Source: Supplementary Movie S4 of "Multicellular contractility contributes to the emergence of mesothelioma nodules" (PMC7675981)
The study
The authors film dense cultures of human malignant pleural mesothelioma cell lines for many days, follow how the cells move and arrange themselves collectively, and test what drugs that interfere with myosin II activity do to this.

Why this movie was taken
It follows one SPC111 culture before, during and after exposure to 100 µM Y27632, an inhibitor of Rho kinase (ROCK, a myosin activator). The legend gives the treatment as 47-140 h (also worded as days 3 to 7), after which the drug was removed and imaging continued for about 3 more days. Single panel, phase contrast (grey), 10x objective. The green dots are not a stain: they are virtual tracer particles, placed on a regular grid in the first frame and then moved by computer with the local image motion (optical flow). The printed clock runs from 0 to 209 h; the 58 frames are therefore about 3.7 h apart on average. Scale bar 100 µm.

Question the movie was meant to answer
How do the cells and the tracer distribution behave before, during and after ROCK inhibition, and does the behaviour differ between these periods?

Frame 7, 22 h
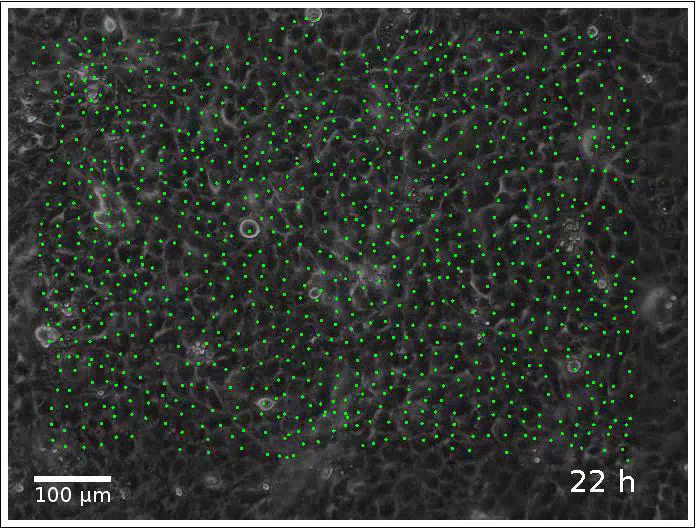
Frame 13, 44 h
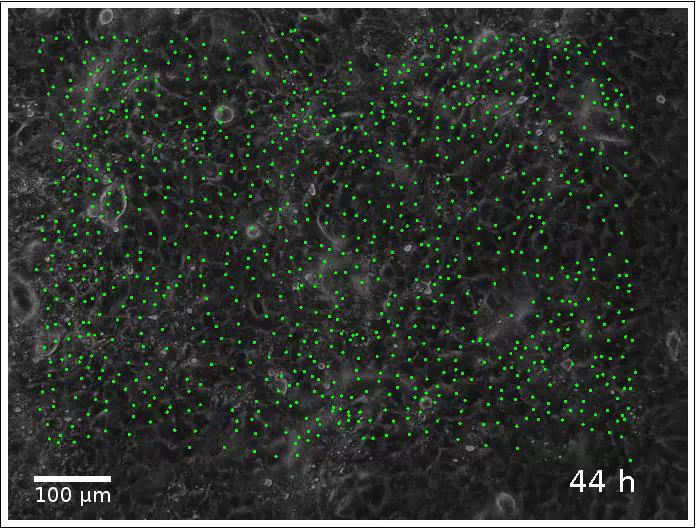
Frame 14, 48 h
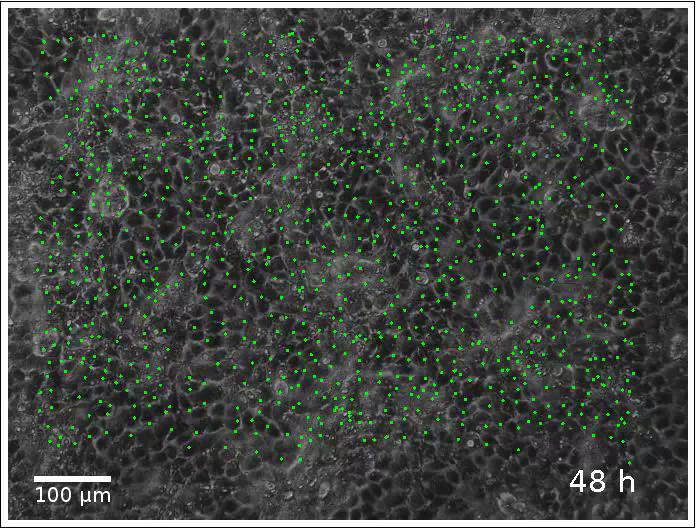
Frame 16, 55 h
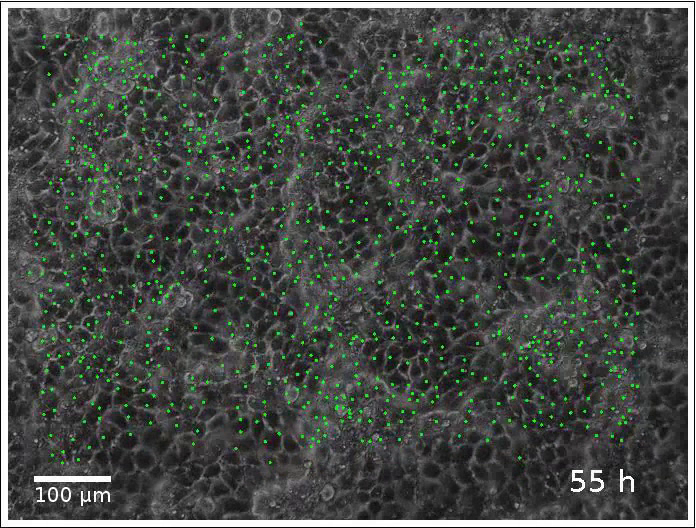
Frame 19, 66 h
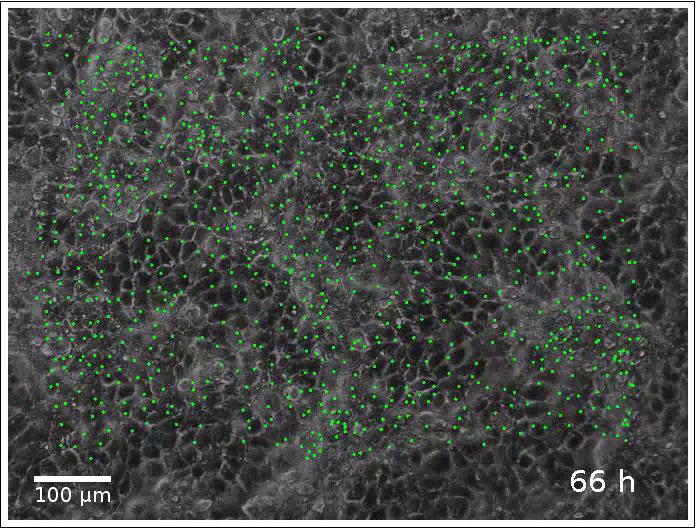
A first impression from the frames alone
A convergence site present by 22 h becomes a band junction more than a week later. Seen: tracers bunch near the lower edge by 22 h, before drug. The cluster persists through inhibition and lies in the main junction of thick bands at 209 h, having moved little until the last interval. The upper-right concentration also dates from before the drug. Inference: the site of later tissue gathering may be set on the first day and survive about 93 h of ROCK inhibition, so tension would amplify a pre-existing pattern. A fixed adhesive spot, local high density or a cell subpopulation could seed it. Tracers accumulate irreversibly, so some memory is built into the method.

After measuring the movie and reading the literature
Early tracer cluster does not mark future bands
In one drug-treated field, tracer dots do bunch at one spot before the drug and stay bunched for a week, but tracers are never reset, and when they are restarted early gathering does not clearly predict where that tissue gathers later.

Dense mesothelioma cultures pull themselves into thick bands. The first reader saw virtual tracers gather near the lower edge before ROCK inhibition, stay gathered, and lie in a band at the end, and asked whether the site was fixed on day one.

What could not be tested comes first: a cause such as matrix patches or a cell subpopulation, and a link to bands across many fields.

The cluster is real. Tracer density there is 1.43 times the start at 22 h, 2.59 at 136 h and 3.39 at 209 h. It holds still until 136 h, then moves about 70 pixels, beginning with washout. The upper-right case predates the drug but its material travels.

The inference is not supported for this field. Tracers are placed once (Methods), so persistence is expected, and 88% of tracked material ends in a band. I linked the dots, rebuilt the flow (it reproduces the authors' density at r = 0.79-0.95) and restarted the tracers. Pre-drug compression of the same material predicts neither compression during drug (r = 0.02) nor after washout (r = 0.00). By place, tracers restarted at 48 h show no relation to the pre-drug pattern by 139 h (r = 0.08-0.09).

Three measurements go the other way. Tracers restarted at 143 h correlate with pre-drug density at 176 h (r = 0.27-0.29), but this weakens to 0.12-0.21 away from the grid edge and does not last to 209 h. The lower-central spot is strongly compressed before and during drug, 1 of 7 sites, though ordinary afterwards. Two of nine automatically found peaks are strongly compressed during drug (chance 0.07), while the nine together average the 50th percentile.

Other fields are mixed. With margins, 0 of 3 drug-treated fields and 1 of 3 untreated fields show early compression predicting late compression. By place, untreated S3 does show early sites relating to later gathering (r = 0.32, inner area 0.48; 0.25 detrended). So untreated cultures may keep early sites; survival through ROCK inhibition is what lacks support. Maps are noisy, and a weak memory is not excluded.

The paper plots tracer spread rising before drug and more slowly under it (Figs S3-S5), with contraction reduced, not abolished (Fig 4c). I found no claim about position. The nearest paper I opened, on smooth muscle sheets (PMC10008632), relates hole sites to density fluctuations.

Best reading: a true early cluster whose persistence mostly reflects how tracers accumulate.

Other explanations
(1) Field-wide prepattern surviving ROCK inhibition and amplified later (about 8%). For: point (a) above; the paper's model amplifies density perturbations. Against: r about 0 for the same material in S4 by two flow methods, raw or detrended; nothing by place during drug; S1 drug field with margin 0.17 and 0.00, S2 blebbistatin negative. Contrary: S1 drug without margin, detrended, 0.33 and 0.30 (p <= 0.004), not trusted because of borders and printed labels. (2) One locally persistent spot at the lower centre (about 15%; seen in 1 of 7 hand-picked sites). For: (b) above; thick tissue lies beside it, partly below the grid edge. Against: after washout its material is at the 42nd percentile, and a grid restarted at 143 h is sparse at the old place (21st percentile at 176 h, 18th at 209 h). The upper-right site is at the 42nd percentile during drug. (3) Grid-edge effect: shapes both clusters and probably raises point (a); does not create the lower one. (4) Drift, focus, splice: brightness steps fit the drug changes; drift too small. (5) Memory in UNTREATED cultures: mixed. For: S3 by place, 44 h density vs grid restarted at 143 h, r = 0.32 at 209 h and 0.48 in the inner area, falling to 0.25 (p 0.047) detrended; S1 control 0.28-0.48; S2 control pre to mid 0.28-0.35. Against: S3 by material pre to late -0.09 to 0.03; S2 control pre to late about 0. So early sites may matter without drug; this does not show survival through inhibition.

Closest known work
Nearest opened: PMC10008632 (keyword passages): contractile smooth muscle sheets form 3D clusters; hole nucleation sites 'appear to be related to local fluctuations in cell density', though holes also form where density looks uniform. Same: contractile sheet, role of early fluctuation. Differs: holes rather than convergence sites, another cell type, and no washout memory test in the passages read. PMC7675981 (source, opened): same movie, averages only, no position. PMC6834294 (abstract only): contractile network patterning on Matrigel. PMC9477739 and PMC9618044 (abstracts only): subcellular actomyosin instabilities. What is left as new is only a mostly negative position test in this field.

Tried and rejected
Continuous tracking from frame 1 lost lock on about a third of dots after 139 h; replaced by frame-to-frame linking. First S1 analysis showed memory in both panels (r 0.35-0.41); with a 45 px margin S1 drug fell to 0.17 and 0.00 while S1 control stayed. S3 pre to mid with the image flow was 0.19 (p 0.02), 0.13 detrended. Drug vs post-washout compression in S4 (0.27, p 0.006) falls to 0.07 after detrending, so it may be a field-wide trend. Brightness as a band marker (first frame vs last 0.45 in S4, -0.02 in S3) dips to 0.19 at 66 h and follows illumination steps, so not used. Several of these tests are exploratory and p values are not corrected for their number.

